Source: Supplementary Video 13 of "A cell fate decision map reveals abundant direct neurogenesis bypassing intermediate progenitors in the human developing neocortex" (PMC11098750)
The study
The authors film basal radial glial (bRG) cells, progenitors of the developing human neocortex, in slices of fetal frontal cortex and in cerebral organoids. They then fix and immunostain the same slices (SOX2 for bRG cells, EOMES for intermediate progenitors, NEUN for neurons) to find out what each filmed daughter cell became.

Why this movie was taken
It belongs to the part asking whether inheriting the mother's long basal process is linked to daughter fate. It shows a fetal slice (gestational weeks 14–17 for this data set; exact age not given) infected with a GFP retrovirus. Single grey channel: GFP fills infected cells, showing bodies and processes; it does not report fate, and the fate stains are not in the movie. Spinning-disk microscope, 20× objective, maximum projection of an 80–100 µm stack. One panel. The printed clock, read as hours:minutes, runs from 18:15 to 43:45, apparently about 15 min per frame. Scale bar 20 µm. Tissue orientation and the cell to follow are not marked in the frames supplied.

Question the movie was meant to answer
How does a bRG cell behave around its division, and what becomes of its process and its two daughters?

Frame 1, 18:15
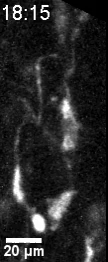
Basal radial glia are progenitors that have detached from the ventricular surface and sit in the outer subventricular zone. Many keep a long basal process toward the pia, which carries signals and serves as a track for migrating neurons. In other work, a bRG cell often makes a fast jump of its soma (mitotic somal translocation, driven by actomyosin) along this process, rounds up and divides. The process usually survives mitosis and can pass to one daughter. The experiment asks whether that inheritance goes with staying a progenitor or differentiating; GFP can show shape and lineage but not fate.

Here several infected cells share one main axis, probably the radial one. A slender, spindle-shaped cell tapers into a thin, kinked fibre running away from its soma, as a bRG process would, and a faint strand links its other end to a compact, very bright oval cell. These could be sisters, or merely neighbours overlapping in the projection. Beside them lies a broader, angular cell, and farther along the axis an elongated GFP-filled structure, perhaps two overlapping somata, carries its own thin process. The oval cell is compact enough to be in or near mitosis, but no division is visible yet, so the mother cannot be identified.

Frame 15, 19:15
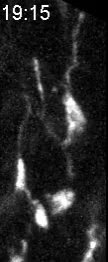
No cell has divided in this hour, but the broad, angular cell is rounding up: it has withdrawn its lower tail and become a blunt, compact soma. That could be cortical tension building before mitosis, or simply a migrating cell pulling in its rear. The very bright oval cell has instead lengthened, and its strand to the spindle-shaped cell persists and stands out more clearly. This weakens the idea that it was rounding for mitosis, and a lasting link would fit sisters or one cell contacting another, though overlap is still possible.

The elongated structure now looks like one cell with a swollen soma and a long kinked process leading away from the angular cell, as in a bRG. The spindle cell's kinked fibre was probably two crossing processes: its distal stretch runs down to the base of this large cell. There it lines up with a faint process that continues to the upper corner of the angular cell by 18:45. One long fibre could therefore belong to the angular cell and merely pass the large cell, or the large cell could have a lower process of its own. The distal stretch loses its bent tip within one frame, as blurred structures around it also vanish, so a change of depth explains this better than remodelling.

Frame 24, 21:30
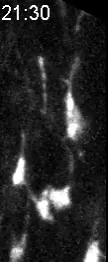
Neither compact cell has divided. Both have instead become more protrusive, as interphase cells probing their surroundings do. The oval cell stays smooth until about 20:45, then within 45 minutes tapers into its strand, turns angular and sends out a short foot and a stubby arm toward the broad cell. The broad cell never becomes a sphere: it keeps reaching toward the oval cell with a faint side process and ends up blocky, with sharp corners, so mitosis is not imminent. Their near-touching edges could mean contact, but the projection cannot exclude different depths.

The large cell has narrowed without its soma jumping. The thin process between its base and the broad cell's upper corner persists, while its own upper process dims patchily and gains a small side spur. The spindle cell's visible process has shortened, through retraction or thinning below detection. More of another soma appears at the lower edge along its own process, but it shifts by about 3 µm together with the spindle cell above it, so the tissue as a whole has moved and this is not evidence of migration or somal translocation.

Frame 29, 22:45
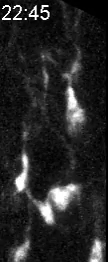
No cell divides in this interval; the cells redistribute their somata and rework their processes. The spindle cell's soma slips down from its upper process by only about 3 µm, roughly a fifth of its length, mostly after 22:00, and the oval cell below shifts the same way. A narrow neck appears by 22:30, then the process thickens again and the soma bulges off to one side of it. That neck is not cytokinesis, because no second cell body separates. The nucleus and cytoplasm probably moved within a process that stayed anchored, although pulling through the strand could also do this.

The broad cell replaces its sharp corners with one blunt protrusion pointing away from the oval cell, emerging from 22:30, as its soma becomes rounder. The protrusion forms at the corner that the faint thin process reached at 22:00–22:15, so cytoplasm may be gathering at a process base. That would fit either migration or preparation for somal translocation. The oval cell stays tapered and keeps its strand.

The large cell's spur becomes a stubby branch and its upper process looks fuller, so the earlier dimming was not steady withdrawal. Neither soma at the lower edge has rounded up.

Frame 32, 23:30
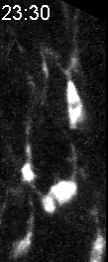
Still no division, but the broad cell now looks like a better bRG candidate. It draws its blunt protrusion into a fuller, smoother soma, while a thin process becomes clearly continuous with its upper corner from 23:15. The stretch passing the large cell's base therefore more likely belongs to the broad cell, and its faint upper course may join the kinked fibre. Rounding while keeping a thin process would fit a bRG approaching mitosis, but the soma is not yet spherical.

The oval cell also shortens and becomes more compact as its strand dims, so it is pulling in its taper. It now abuts the broad cell, though contact remains unproven. The spindle cell's off-axis bulge returns into line as a compact soma beneath a thinner process, consistent with nucleus and cytoplasm gathering together.

A dim band crosses the large cell's soma from 23:00 onward. Without prior rounding, overlapping somata or an internal GFP-poor region seem likelier than cytokinesis.

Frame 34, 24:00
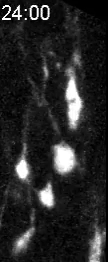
The broad cell now makes the move expected of a bRG about to divide: its soma jumps along its process, very probably mitotic somal translocation. At 23:45 the soma is round, with a cone of cytoplasm drawn into the process base. By 24:00 it has advanced about 15 µm, one soma length, and is large and nearly spherical, while its neighbours hold their places. Slow preparation followed by a jump within one frame interval fits the myosin-II-dependent translocation described in other human tissue [PMC7467727], although only a division will confirm mitosis.

Its process now runs from the rounded soma to the kinked fibre, supporting the connection I suspected and suggesting that the process persists through rounding.

The oval cell stays behind and points a short tip toward the departed soma, where a faint bridge had joined them. This suggests stretched adhesion, though it could be a new protrusion. The large cell's band neither widens nor splits the soma, further weakening cytokinesis.

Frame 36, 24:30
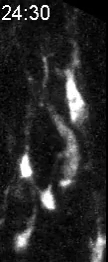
The broad cell divides, confirming that its jump was mitotic somal translocation and that it was the bRG mother. The sphere of 24:00 has become two bodies with a tight waist between them by 24:15, so anaphase and furrow ingression fit within one frame interval. The daughters lie one beyond the other along the process axis, meaning the cleavage plane cut roughly across it.

The upper daughter tapers toward the mother's process and is probably its heir, with the kinked fibre still visible beyond.

By 24:30 rounding tension has been released: the pair spreads into a long, curved, dimmer band, with a faint side spur and a bright lower tip extending toward the oval cell. Spreading into thinner shapes would explain much of the dimming. The waist is no longer visible, probably because the daughters press together or overlap, although furrow regression is not excluded.

The large cell's band has shrunk to a small dark spot, favouring an internal GFP-poor region over division.

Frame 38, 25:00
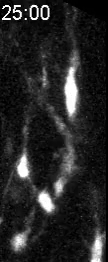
The newborn daughters are still re-elongating after mitosis, and the one nearer the oval cell is building a new process on the side opposite the inherited fibre. Its bright, transverse tip first sends out a thin extension past the oval cell at 24:45. By 25:00 the tip has swung into line with this extension and become a thicker body, so cytoplasm probably followed the exploratory protrusion. This body could instead be a small daughter soma, because the boundary between the sisters remains hidden in the slimmer, dimmer band.

The upper stretch narrows toward the kinked fibre, consistent with its daughter keeping the mother's process. The fibre's hooked end is no longer visible and the rest is patchy, suggesting remodelling or thinning, so inheritance remains probable.

The large cell has become a slender spindle, losing its side branch and dark spot without dividing. The oval cell has largely withdrawn its tip, so no stable bridge to the daughters is evident.

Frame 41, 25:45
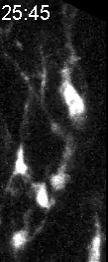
The daughter nearer the oval cell pulls its cytoplasm back from the process it had begun, although a thin remnant may persist. Its tip thins to a small remnant by 25:15, the blunt end pulls away by 25:30, and by 25:45 a rounded soma hangs beneath a narrowing stalk. Cytoplasm has probably gathered around the nucleus as the cell reshapes after mitosis. A small knob stays beside the oval cell, and by 25:45 it sits at the top of a fine process that has appeared since 25:00 and runs on to the lower-edge soma. That line could be the daughter's own outgrowth, thinned rather than lost, or a process of the lower-edge or oval cell.

The inherited fibre looks slender and more continuous, with a swelling at its bend, so its patchiness at 25:00 was not lasting loss. The upper daughter has no distinct soma: it may occupy the stalk or overlap its sister, whose rounded body has a dimmer lobe. Which daughter owns the fibre is therefore less certain than I suggested.

The spindle cell now splays two processes from the end opposite its fibre, one toward the oval cell, which broadens a corner to meet it. The large cell's soma swells at its lower end, reversing its slimming without rounding up.

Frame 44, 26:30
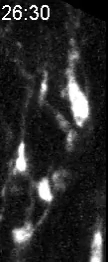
The two sisters now come apart, and the upper one looks again like the heir to the mother's fibre. The stalk joining them thins from 26:00 and is no longer visible at 26:30. Meanwhile the swelling at the fibre's bend enlarges into an elongated body, continuous with the kinked fibre above and ending in a short trailing piece below. That body is probably the upper daughter's soma, or cytoplasm gathering there, so my 25:45 doubt about ownership weakens. A brighter stretch farther up the fibre suggests that cytoplasm is also moving into it.

The lower daughter stays rounded beside the oval cell, with no clear long process. Between 26:15 and 26:30 it dims abruptly to a patchy, hollow-looking body while its neighbours stay bright. It may have flattened, moved deeper or begun to lose cytoplasm; death is possible but unproven.

The large cell's soma shifts downward and its faint lower lobe sharpens into a pointed tip, as if starting a new process rather than rounding.

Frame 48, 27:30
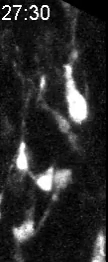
The lower daughter is alive: it refills to a solid soma by 26:45, so the 26:30 dimming was transient and death is now unlikely. It then becomes blocky against the oval cell and extends a short tail from its base, in line with the thin process running toward the lower-edge soma. Either the daughter is growing a process there or it merely overlaps one already present.

The oval cell reshapes toward its neighbours. It pulls its lower foot away from that same process, becomes triangular with a flat side facing the daughter, and raises a spike along their border. Its strand to the spindle cell grows clearer and straighter, perhaps under tension, though a dark gap leaves contact with the daughter unproven.

The upper daughter keeps its soma on the kinked fibre and draws its trailing piece into a tapered, aligned tail. This bipolar form strengthens its claim to the fibre.

The large cell loses its pointed tip and becomes club-shaped, so that process was not sustained.

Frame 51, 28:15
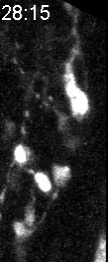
The inherited fibre is now breaking up into beads, and the upper daughter fades with it. Its bright stretch above the bend condenses into one bead by 27:45 and scatters into small dots by 28:00. The soma, still elongated and well filled then, is only a faint trace at 28:15. Retraction, cytoskeletal failure or degeneration could explain this, as could a move out of the imaged depth. Fibres of other human radial glia thin to varicosities during mitosis itself [PMC5290330], but this beading comes about four hours after the division.

The spindle cell's upper process beads over the same time while its soma rounds to an oval, and the oval cell pulls its corners into two knobs at 28:00, then becomes a smooth ellipse. Such synchrony suggests a shared local stress, though the large cell keeps its process. Rounding could also precede mitosis, but no cell divides.

The lower daughter stays angular as a gap opens beside the oval cell, arguing against firm adhesion between them. The lower-edge soma resolves into two lobes, probably a branching cell or overlapping neighbours.

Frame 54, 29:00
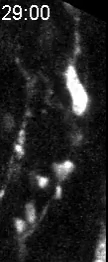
The spindle and oval cells are now probably dying: both somata shrink and lose GFP within 45 minutes. The oval cell becomes lumpy at 28:30, contracts into a small ball by 28:45 and is a dim remnant at 29:00. Its strand to the spindle cell breaks into an isolated bead, then disappears. The spindle cell rounds at 28:30 beneath a large bead, then dwindles to a small knot on a fuller process. Some cytoplasm may have entered that process, but so large a loss suggests leakage or breakdown. Beading, rounding, then shrinkage fits degeneration better than the mitotic rounding I left open at 28:15. Their shared timing could reflect kinship or local stress; the large cell stays bright, shortening slightly.

The lower daughter persists but tapers toward a swelling on its tail while GFP concentrates in a corner knob. That could be protrusion or early beading. Its sister remains unresolved; only faint traces of the inherited fibre are visible, so loss and movement out of depth both remain possible.

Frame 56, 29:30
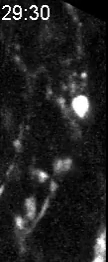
The large cell abruptly abandons its elongated form. Within 15 minutes the upper half of its soma withdraws or breaks up, leaving a bright sphere with a lower nub and a trail of large beads up the process. By 29:30 the soma is a compact teardrop, and only one bright bead and faint dots remain near it. The lower end barely moves, so this is collapse in place, not a translocation jump. Rapid rounding could precede mitosis, with the process thinning to varicosities, but detached beads that quickly fade suggest fragmentation; a division or shrinkage should decide. Its sparing at 28:15–29:00 no longer argues against wider tissue stress.

The spindle cell's knot shrinks further, consistent with degeneration, while the oval cell's remnant stays small and lumpy. The lower daughter briefly looks fuller, then becomes smaller, dimmer and two-lobed as its tail-aligned process thickens. Cytoplasm may be moving into that process, although GFP loss is also possible. A faint beaded strand near the large cell may be fibre residue, but its owner is unclear.

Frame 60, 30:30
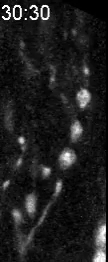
The large cell does not divide: it stays a full teardrop until 29:45, then shrinks and loses much of its GFP by 30:00, ending as a dimmer, mottled body. This favours degeneration over mitotic rounding.

The upper daughter may be reappearing. The kinked fibre becomes continuous again at 29:45–30:15, leading into a faint body between the large cell and the lower daughter. By 30:30 that body is a bright, compact oval and the fibre is fragmented. Cytoplasm may be gathering from a failing process, or the soma may have moved back into depth. Its gradual emergence from an existing faint shape argues against origin by division of the large cell.

The lower daughter abruptly consolidates its two lobes into a brighter sphere at 30:00, then turns slightly granular without dividing, so mitosis and stress both remain possible. A gap now separates it from the straightening, bulb-tipped process below, although the two still touched at 29:30. The link may have thinned below detection as cytoplasm drew into the soma, or the process may belong to a lower-edge cell; its owner is open.

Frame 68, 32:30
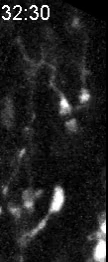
The two daughters now move in opposite directions. The lower one is translocating along its process, away from the inherited fibre. The process reaches its round soma by 30:45–31:15 and thickens as GFP pours in, so it is the daughter's own. By 31:45 the cell is stretched, with a flared rear and a second swelling ahead, and by 32:30 a bright rod-shaped soma sits about 27 µm farther down the process with no trailing piece. A leading process that swells before the rear catches up suggests nucleokinesis, as in migrating neurons [PMC7490296], probably actomyosin-driven. The sphere was therefore not mitotic.

The kinked fibre is continuous again by 31:15 and then ends on the oval body, supporting that body as the upper daughter. The body fades by 31:30, and a soma fills out about 16 µm nearer the kink from 31:45, probably the upper daughter drawn up its fibre. A thin strand also ties this soma to the large cell's remnant, and a dim body persists below, so contact, a separate cell or cytoplasm left behind are possible. The fibre's recovery argues that the beading was reversible.

The large cell keeps shrinking but retains its process.

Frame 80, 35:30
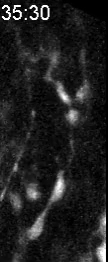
The lower daughter's cytoplasm, and perhaps its nucleus, pushes on into its leading process, but a large body stays behind. The process thickens by 33:00, and a bright swelling fills its far part by 33:30 as the original soma dims. By 34:00 a waist separates two bodies, and from 34:30 a thin strand still joins them. No sphere precedes the split and the second body fills within the process, so this looks more like nucleokinesis with lagging cytoplasm than cytokinesis. Two cells sliding apart, or a division missed between frames, remain possible. The rear body then grows a pointed tip toward the upper daughter.

There, the dim body beneath the upper daughter brightens from 33:00 to 34:30 as the soma above narrows. It dims at 35:00 and partly recovers, so cytoplasm may shuttle between them or two cells may touch. I may therefore have overstated the upward pull at 32:30. A faint beaded process below the dim body nearly reaches the rear body's tip; contact is unproven.

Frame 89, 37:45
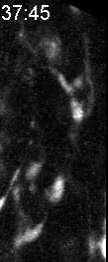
The lower pair draws farther apart, from about 26 to 31 µm, while both bodies stay well filled. Their link thins but stays visible through 37:30; only at 37:45 does most of it drop below detection, leaving a short trailing tip on the forward body. One frame cannot tell a thinned process from a real break, so one cell with a long leading process, two cells sliding apart or a shed fragment all remain possible. The forward body bends along its track, and the rear one becomes compact and blunt.

The fine process from the upper pair meanwhile spans the whole gap to the rear body's tip at 36:00–36:30, then fades after 37:00. The separated daughters may have touched again briefly, though overlap in projection is possible.

Higher up, the body beneath the upper daughter elongates and gains over half its GFP by 36:30, then holds steady. The segment above dims by about 40% only after 36:45, so the timing does not fit simple transfer. A blurred third body gathers on the fibre beyond them from 35:45, perhaps another soma at a different depth.

The large cell shrinks to a small knob, as a long curved process becomes visible beside it; its owner is unclear.

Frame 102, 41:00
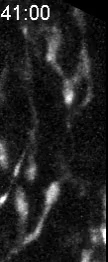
The lower pair now looks like one cell. Its thin link is plain again at 38:00 and persists, patchy and sometimes faint, then becomes a continuous, thick process at 40:30–41:00 as the forward body slims into it. The rear body stays in place as a full soma. The forward swelling was therefore probably cytoplasm travelling in a leading process whose nucleus stayed behind. A second cell moving on down the same track is still possible.

Higher up, the body beneath the upper daughter climbs about 7 µm toward the fibre by 40:00, tapering into it on the way. GFP in the segment above shifts the other way, to meet the blurred third body, and the two merge into one elongated upper body with a thin process connecting it to its partner. This resembles one cell redistributing cytoplasm or two cells in contact; if the blurred body was a separate soma, two cells become likelier. The lower process breaks into dots as it fades.

The large cell's knob elongates and merges with the curved process after 40:00, forming a Y with the lower body. That could be regrowth or overlap. No cell divides.

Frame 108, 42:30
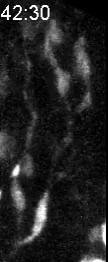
The lower daughter moves its cell body forward again, strengthening the one-cell reading. Its soma holds position until about 42:00 while the leading process thickens. By 42:15 the bulk of the GFP has shifted into that process, and by 42:30 the soma is a bright spindle with a pointed rear. Filling ahead followed by a quick rear advance fits nucleokinesis, probably actomyosin-driven, although the nucleus itself is unlabelled. A faint trailing strand remains in line with the patchy process below the upper pair; continuity is unproven.

The upper body creeps toward its partner as their connecting process thickens, again without resolving one cell from two. The Y-shaped arrangement comes apart: its side arm shortens and is gone by 42:30, leaving a separate spindle-shaped cell with its own footed process. My Y was therefore probably contact or overlap, and whether this is the recovered large cell remains unclear.

Nearby, two small bright bodies lose their visible strand, and one becomes compact, as a migrating cell or its fragments might. No division is visible.

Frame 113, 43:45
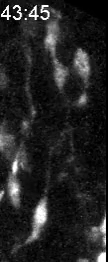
The lower daughter consolidates after its forward move instead of advancing again. From 42:45 its spindle-shaped soma gathers into a shorter, bulging body at about the same place, while the leading process stays extended ahead. Its rear draws out into a thin trailing process, which by 43:15–43:30 can be followed back to a faint branched fibre below the upper pair. This supports the continuity I left open at 42:30 and gives the cell a bipolar form, although the branch may belong to another cell. The pause fits the rest phase of stepwise nucleokinesis.

The upper body's GFP concentrates toward its partner as their link thins by 43:15, then they draw slightly closer; one cell or two remains unresolved. The separate spindle-shaped cell shortens into an oval and withdraws its foot to a knob, without dividing.

The two small bright bodies nearby come back into apparent contact, so their separation was not lasting. The movie ends with both daughters' fates undecidable from GFP alone.

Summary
Basal radial glia are progenitors that divide away from the ventricle. Many keep a long process, along which actomyosin is known to pull the soma before mitosis. Here the mother gathered into a smooth soma beneath its thin, kinked fibre (23:30), jumped about 15 µm, one soma length, toward it and became nearly spherical (23:45–24:00), then split by 24:15, roughly across the fibre's axis. The daughters re-elongated and separated by 26:30. The upper one probably kept the fibre, which beaded and faded around 28:15, then looked continuous again by 31:15. The lower one pulled back the thick tip of an early process (24:45–25:45), stayed compact, then filled a process pointing away from the fibre and moved about 27 µm along it (31:00–32:30). It paused, advanced again around 42:15–42:30, and ended bipolar. Meanwhile the spindle and oval neighbours shrank and lost GFP (28:15–29:00), probably dying, and the large cell collapsed from 29:15 without dividing.

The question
The movie answers partly. The behaviour around division is clear: translocation along the process, rounding and cleavage (23:45–24:15), with the fibre visible through mitosis (24:00). Inheritance is probably asymmetric: the fibre leads into an upper soma at 26:30–27:30 and again from 31:15, while the lower daughter migrates the opposite way. The two may have touched again through a fine process at 36:00–36:30, but no lasting link formed then. Fading at 28:15–30:15 breaks the tracking, so the later upper soma is only probably the same daughter. A blurred third body gathers on the fibre from 35:45 and merges into the upper body, so the two linked bodies at 43:45 may be one cell or two. GFP cannot show fate, so any link between inheritance and fate needs SOX2, EOMES and NEUN staining of these cells.

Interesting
First, the lower daughter sent growth away from the inherited fibre soon after division, and later migrated that way. Its first tip pulled back, but a fine process lay along the same line from 25:00–25:45, so the later leading process may be a remnant refilled or a new one. Lacking the fibre, the daughter may build its own polarity axis, as sisters without the fibre regrow one in dividing radial glia of organoids [PMC5290330]. The direction is clear, the continuity and cause are not. A membrane label, with centrosome and nuclear markers, or cutting the fibre by laser before division, would test it.

Second, the fibre beaded, faded and became continuous again (28:00–31:15). Processes may survive transient cytoskeletal or osmotic stress, so beading need not mean loss of inheritance. Confidence is moderate, because leaving the imaged depth could mimic it. Membrane and microtubule labels in deeper stacks would help.

Third, the spindle, oval and large cells degenerated within about two hours of one another while the lower daughter survived. They were the brightest cells around it by then, and in another fetal-slice movie of the study (Video 14) two very bright cells break into round fragments within about an hour while a newly divided pair persists. GFP or viral load combined with light damage is therefore a good candidate, but local stress or shared lineage remain possible. The shrinkage is clear, but death is only probable. A caspase reporter, lower light doses and barcoded retroviruses would separate these.

